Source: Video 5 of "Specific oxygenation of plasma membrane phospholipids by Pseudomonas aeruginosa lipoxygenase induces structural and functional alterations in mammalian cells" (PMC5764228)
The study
The authors add purified recombinant PA-LOX, a secreted bacterial enzyme that oxygenates polyunsaturated fatty acids, to human red blood cells and to cultured human lung epithelial cells (A549), and examine the membrane lipids and the state of the cells.

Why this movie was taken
It belongs to a live-imaging set with four enzyme-treated wells and four control wells given PBS. Pre-confluent A549 cells, glass-bottom 8-well slide, 250 µg/ml PA-LOX in the treated wells. Single panel, one randomly chosen fixed spot, 20× DIC with a 488 nm laser; no fluorescent marker, so grey levels show only optical relief. An initial image was taken before addition, then one every 5 min for the first hour and every 15 min afterwards, about 16 h in all, so frame spacing is not uniform. No clock or scale bar.

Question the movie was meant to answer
Does the appearance or behaviour of A549 cells change over about 16 h with the enzyme, compared with control wells, and if so how?

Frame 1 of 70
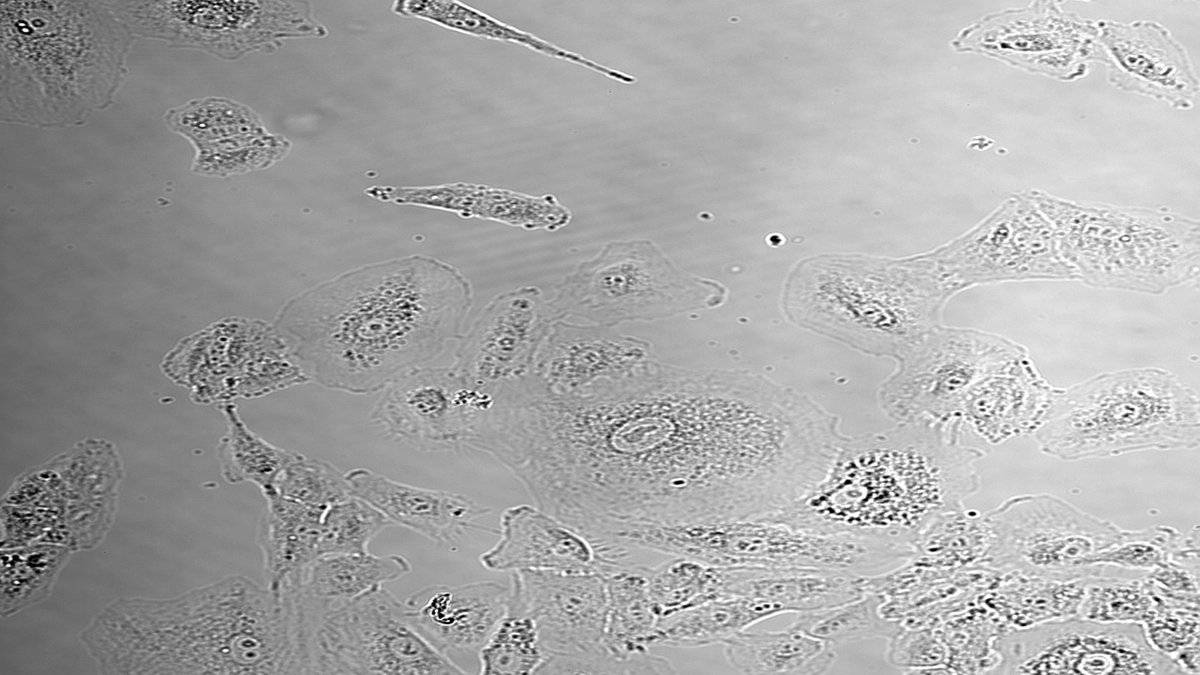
These are A549 cells, a human lung adenocarcinoma line with alveolar type II features, growing as a pre-confluent epithelium that holds itself to the glass by adhesions and an actin cytoskeleton. Each cell depends on a plasma membrane whose phospholipids include polyunsaturated chains. PA-LOX inserts oxygen into such chains, forming hydroperoxides. The test is whether enzyme added outside can reach and oxidise enough membrane lipid to disturb permeability, adhesion or motility, or whether the cells' peroxide-reducing and repair systems cope.

This is presumably the image taken before addition, so it serves as the baseline. The cells look viable and attached: most are flattened, with thin, smooth-edged lamellae around a granular centre of organelles, and nuclei with nucleoli are distinct in many. Islands of touching cells border bare glass, leaving room to migrate. A few isolated cells are elongated, one with a long tapering process that is probably a trailing tail, and fine fibres between some neighbours suggest recent retraction. The population is already uneven: one cell is very large, and another is packed with coarse granules, perhaps lipid droplets, lamellar bodies or vacuoles from stress. I see no widespread blebbing, swelling or detachment, so such changes later would be departures from this state.

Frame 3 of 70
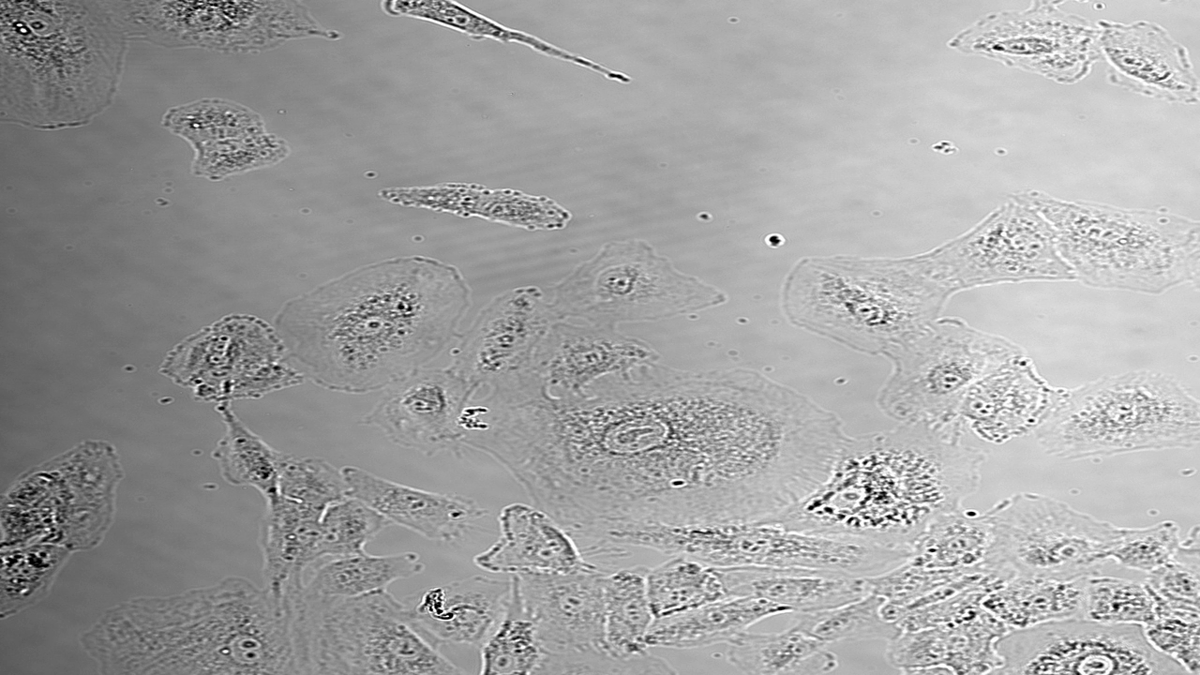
The A549 cells go on remodelling their edges in what are probably the first minutes after addition, with no sign of acute membrane failure. The cell just above the giant cell had a curled lamella tip at baseline; the tip crumples in the next image and then becomes a plain tapered point, as expected when actin-driven protrusion gives way to ruffling and retraction. One upper cell pair throws out a curved ruffle that is gone by the following image, and a neighbour overlapping the giant cell now shows curved folds along its edge. The isolated spindle-shaped cell draws in its narrow end while its broad end stays put, probably tail release.

Nuclei, granular centres and adherent outlines persist, without widespread swelling or blebbing. Such turnover needs ATP and a working cortex, so any lipid oxidation so far has not visibly disabled either. Ruffling is normal in migrating epithelial cells, and medium disturbance during addition could also provoke it, so I would not credit it to PA-LOX.

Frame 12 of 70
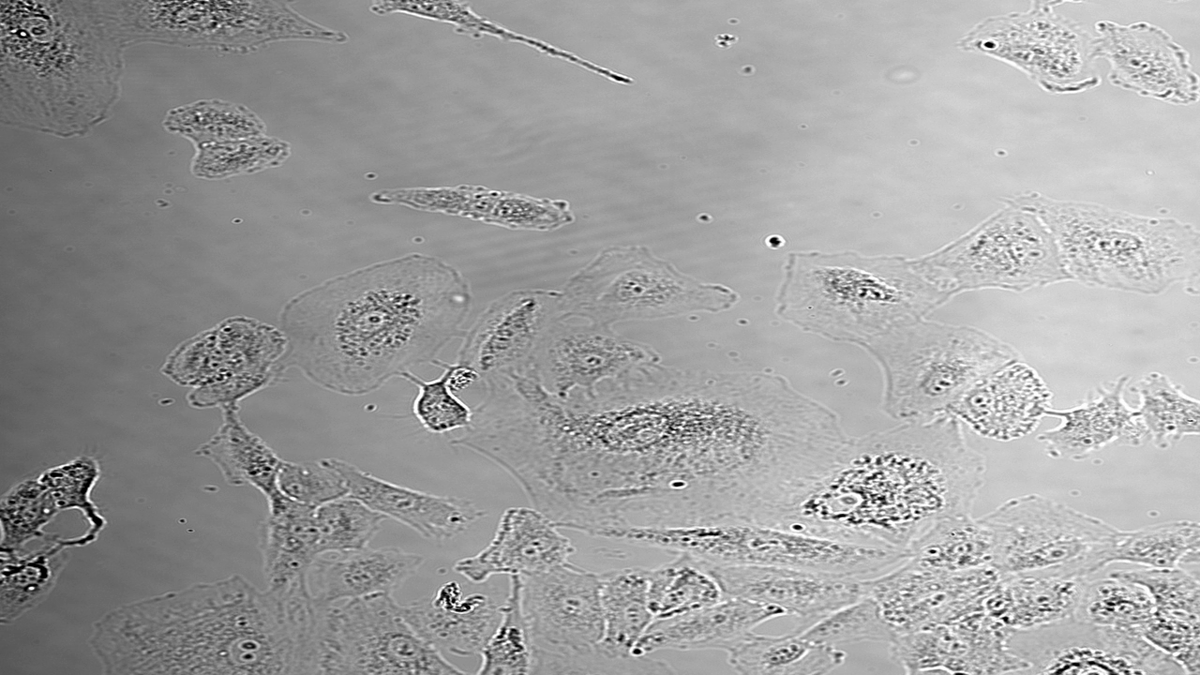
One A549 cell, at the free edge to the right of the giant cell, divides during this interval, within about the first hour if the stated schedule holds. It first pulls in its flat lamella, leaving fine fibres that are probably retraction fibres anchored to the glass. It then thickens into a spindle, pinches at the middle into a dumbbell, and soon becomes two daughters that spread with ruffled, spiky edges. The pinch is presumably an actomyosin ring. Completing furrowing and re-adhesion shows that this cell's membrane, cortex and adhesions still work, and argues against rapid, general membrane failure.

Two other sites contract late in the interval. The small cell left of the giant cell rounds and darkens, tethered by thin strands, and cells at the far left edge draw back around a new gap. This could be mitotic rounding, ordinary retraction or early injury; whether daughters appear will help decide. Most neighbours stay flat.

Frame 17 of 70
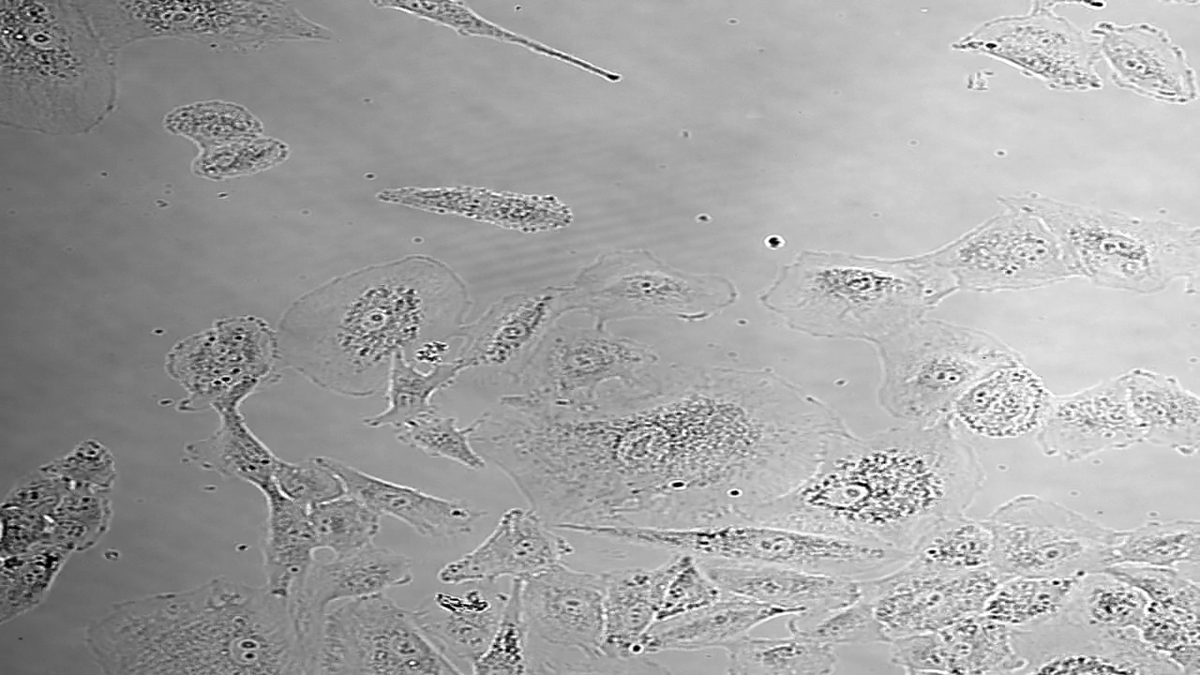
The small A549 cell left of the giant cell was rounding for mitosis, which settles that uncertainty from my last note. It becomes a smooth, bright-edged oval while thin retraction fibres hold it to its neighbours, and a dense central bar, probably chromosomes at the metaphase plate, persists over two images. By the next it has split into two daughters, which then flatten and send out pointed processes. A spindle able to segregate chromosomes, a working cortex and renewed adhesion all imply that this cell remains viable, by about two hours if the stated schedule holds.

The contraction at the far left was a division too, not early injury. The upper cell of that group draws into a dense body beside its gap and pinches into two, one bead standing clear and the other still joined to the group. One image later both have flattened, and a cell boundary then lies between them while the gap narrows to slits. The daughters of the first division now lie flat and touch the granular neighbour again. So far nothing points to PA-LOX toxicity, though three divisions cannot exclude a slower or sublethal effect.

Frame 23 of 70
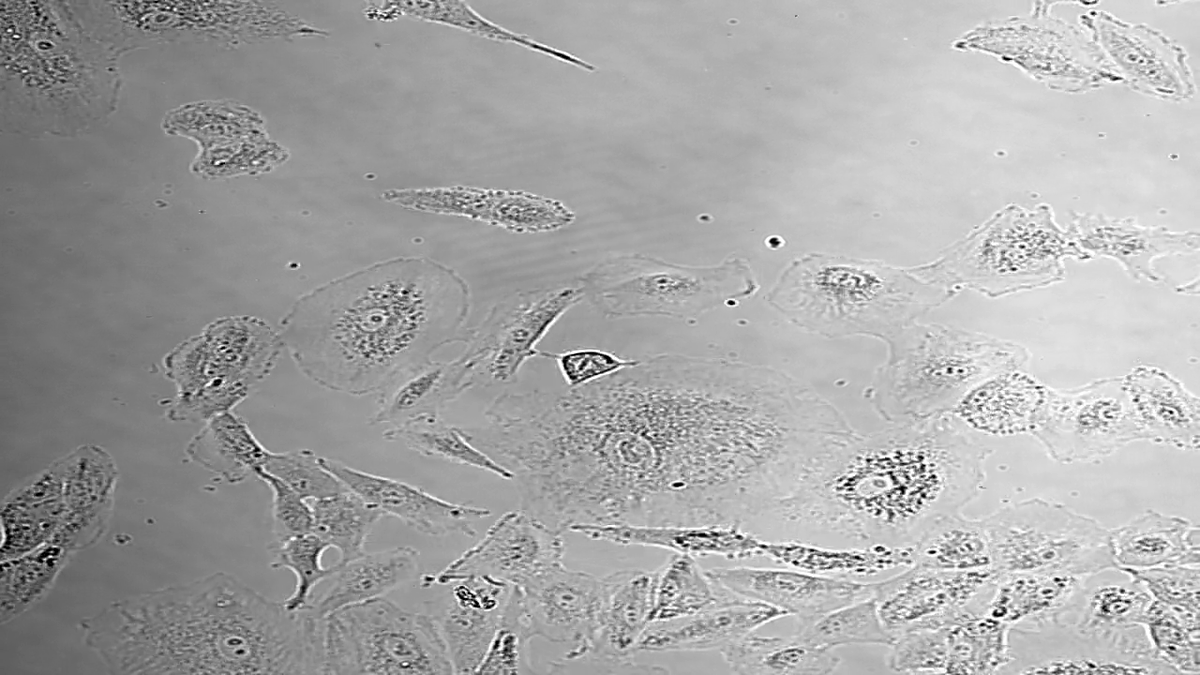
Proliferation continues: three more A549 cells divide in this interval, roughly 2 to 3.5 hours in if the schedule holds. The long spindle cell below the giant cell thickens while thin tails still anchor it, pinches in two, and within about two images its daughters re-flatten end to end. A cell in the cluster at lower left and one in the upper right chain follow the same course; the lower left cell shows a bar across its middle, probably the metaphase plate, before it splits. The retained tails probably preserve each cell's attachment pattern. In other adherent cells, retraction fibres are thought to guide the spindle (PMC7521479), which would explain why the spindle cell's daughters lie along its old axis.

The cell overlapping the giant cell's upper edge has now contracted into a compact, sharp-edged body on short tethers. Mitotic entry is likely after the earlier examples, but injury remains possible until daughters appear.

Six completed divisions argue against a general block of the cell cycle or cytokinesis. Without control wells, they cannot show whether the division rate has changed.

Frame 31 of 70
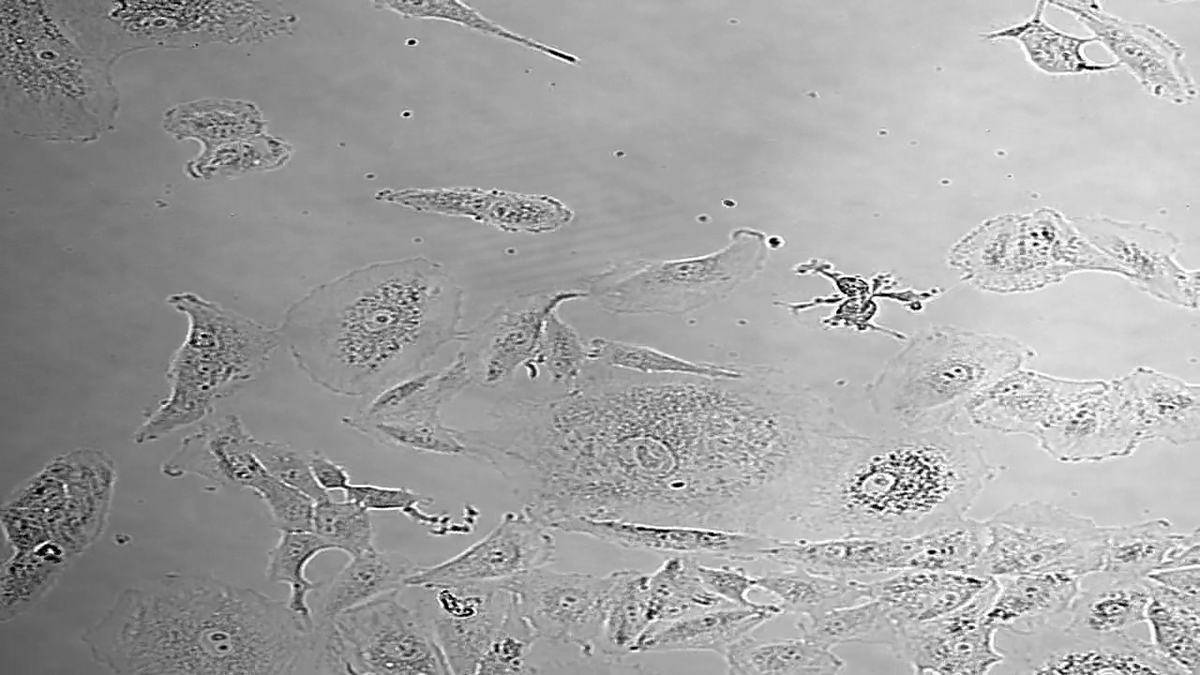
The A549 cells keep cycling, roughly 3.5 to 5.5 hours in if the schedule holds. The compact cell on the giant cell's upper edge was mitotic, not injured: it splits into two daughters within one image, and they soon spread with pointed processes. A cell in the lower sheet divides too: it thickens into a dense lens, pinches into two round bodies, and re-flattens around small gaps. In the lower left cluster, a cell thickens with bars across its middle, probably separating or aligned chromosomes, and becomes two bodies, one trailing a beaded process. That order favours cytokinesis over apoptosis, with the beads probably left by a lamella collapsing around remaining adhesions.

One contraction looks rougher. The flat cell right of the giant cell, unchanged for most of the interval, shrinks to a star and then to a dense, cleft body with knobbed, branching arms. The cleft suggests division, but blebbing apoptosis can look similar; re-spreading would favour division, fragmentation death. A cell at upper right has just contracted onto tethers.

Most neighbours remain flat, so any injury is local, and PA-LOX need not be its cause.

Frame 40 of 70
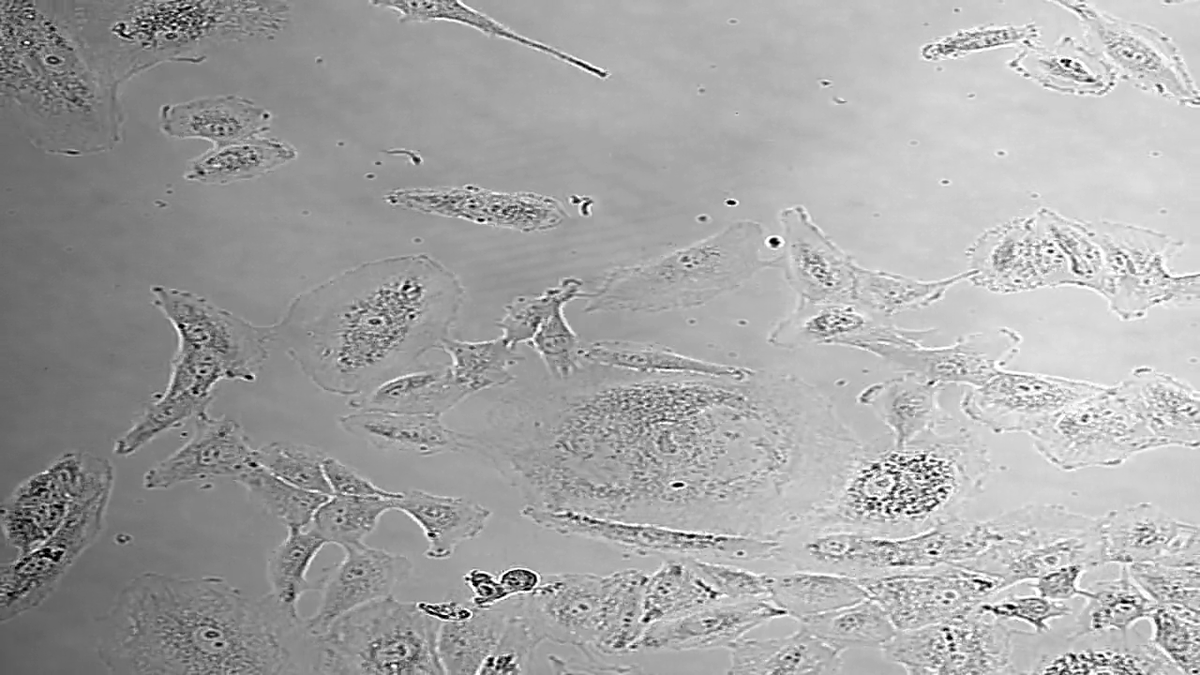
The star-shaped contraction I left open resolves as division, not apoptosis. That A549 cell re-flattens within about two images into a spread daughter pair, and the cell with the beaded process also re-spreads, so those knobbed arms were probably collapsed lamella and retraction fibres. The tethered cell at upper right has likewise become two spread cells.

At about 5.5 to 7.75 hours, if the schedule holds, three more cells follow the same course: one beside the granular cell, one at the giant cell's upper left edge and one in the lower right sheet, which rounds into a full sphere first. The cell beside the granular cell goes from compact body to paired teardrops to flat daughters in roughly an hour. A fourth, in the lower sheet, has just rounded and split into paired, knobbed bodies that have not yet spread.

The giant cell stays in interphase: its nuclear outline and nucleolus remain visible while the nucleus turns and becomes rounder. Its granules crowd along one flank, leaving a sparser zone on the other, so its cytoplasm is being rearranged, probably by cytoskeletal motors.

Repeated cytokinesis and re-adhesion argue against general toxicity so far; a subtler effect needs the controls.

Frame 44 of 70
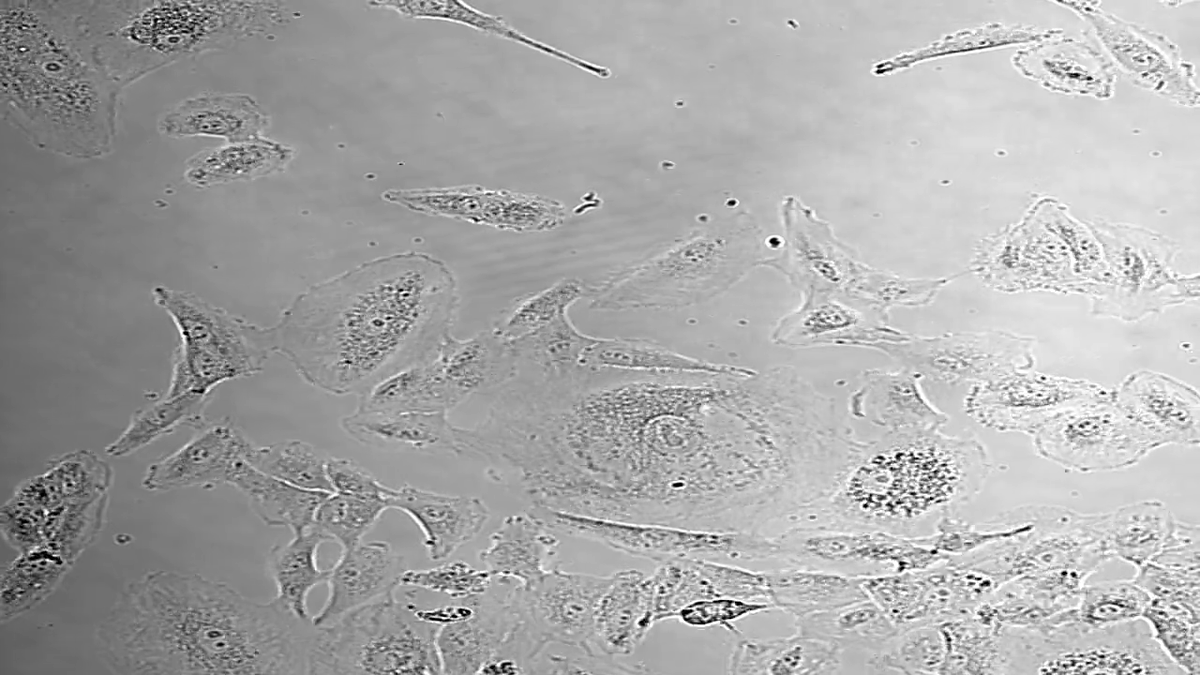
The A549 cells still complete mitosis quickly, with daughters re-attaching, at about 7.75 to 8.75 hours if the schedule holds. The paired bodies in the lower sheet were daughters: they flatten, and their knobbed, spiky edges broaden. A long cell below the granular cell runs the visible sequence within the interval. It thickens between tethers, pinches into a dumbbell, and one image later is largely flat, with a tail still extended. Such speed suggests that adhesions left along the tails guide re-spreading. Another cell in the lower sheet has contracted into a dense lens and is probably in mitosis.

The giant cell remains spread and in interphase. Its nucleus, still outlined and with its nucleolus, has become nearly round, and granules crowd along the same flank as before.

At upper right, a slender cell extends its free end over bare glass, so protrusion and adhesion still work there. I see no spreading cell loss, though subtle PA-LOX effects still need controls.

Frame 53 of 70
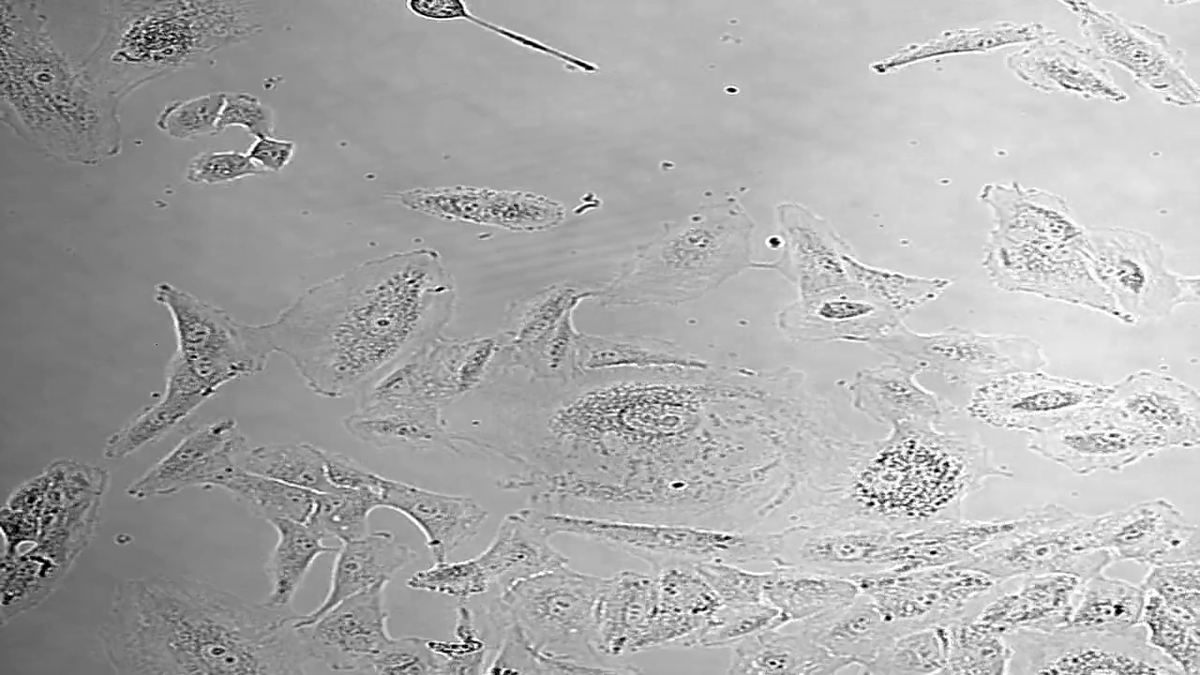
Mitosis still runs to completion in these A549 cells at about 8.75 to 11 hours, if the schedule holds. In the isolated pair at upper left, one cell rounds, shows a central bar that is probably its metaphase plate, pinches into a dumbbell and re-flattens as two daughters; about an hour later its partner does the same, making four cells. Such near-synchrony suggests sisters from an earlier division. The dense lens in the lower sheet also parts and re-spreads, and a cell at the sheet's left end contracts, splits and flattens. The slender cell at the top edge has just balled up while keeping its long tail, so it is probably entering mitosis.

Something different appears right of the giant cell: a few flat cells' nuclear regions become darker and narrower while their lamellae stay spread. A recent daughter at the giant cell's upper left edge changes similarly. Early chromosome condensation, nuclear compression or shrinkage, and gathering of organelles around the nucleus could all do this; rounding would favour mitosis, persistence injury.

The giant cell keeps its nuclear outline, which is now elongated again, with granules packed against one flank. General PA-LOX toxicity remains unsupported, though an altered division rate needs the controls.

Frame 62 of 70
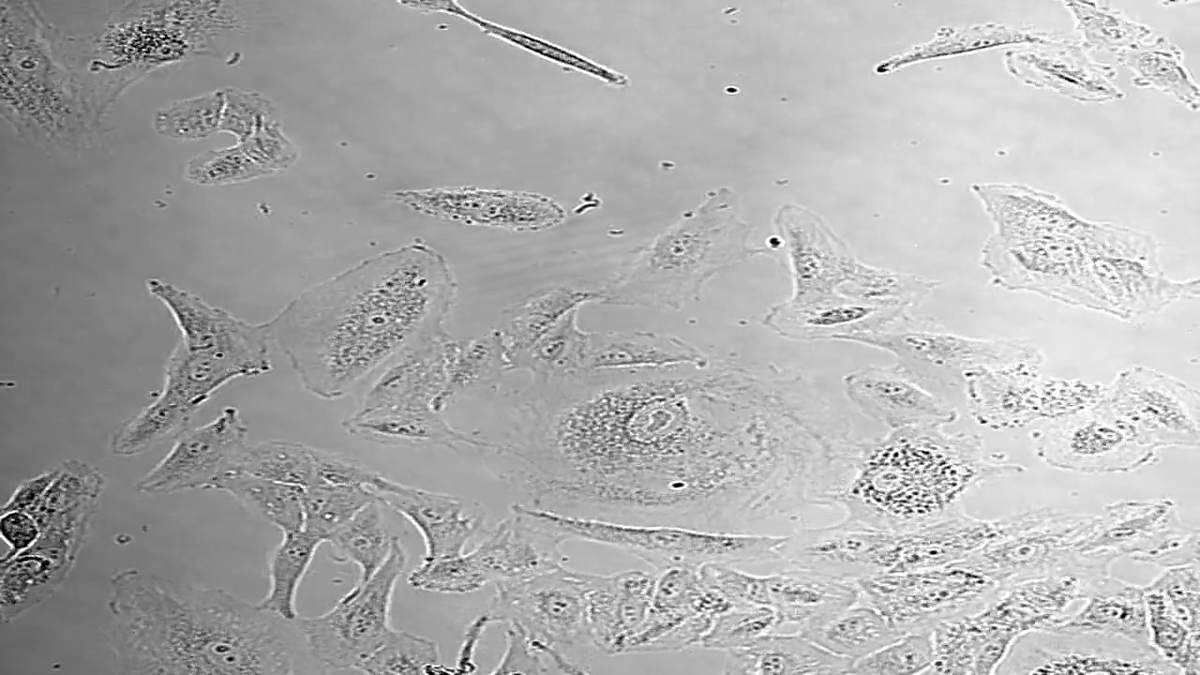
The A549 cells are still dividing at about 11 to 13.25 hours, if the schedule holds, and one dark nucleus from my last note proves to be pre-mitotic. In the cell right of the granular cell, the nuclear outline disappears first, consistent with nuclear envelope breakdown after chromosome condensation. The cell then contracts, pinches into a dumbbell and re-spreads as two flat daughters. Coarse dark granules, many of which already lined the mother's margin, gather between and around them. They may be lipid droplets or endosomes redistributed by division, or a sign of mild stress.

Not every dark nucleus follows this course. The one above it persists in a spread cell, favouring compression or shrinkage over prophase. The one at the giant cell's upper left edge lightens and broadens again without dividing, so such darkening can be reversible.

The slender cell at the top edge divides along its tail, and one daughter stretches into the space the tail occupied. A cell at upper right rounds, splits and re-spreads. A far-left cell has just rounded.

The giant cell's nuclear outline is sharp and tilted to a new angle, with granules still gathered mainly on one side. General PA-LOX toxicity is still unsupported.

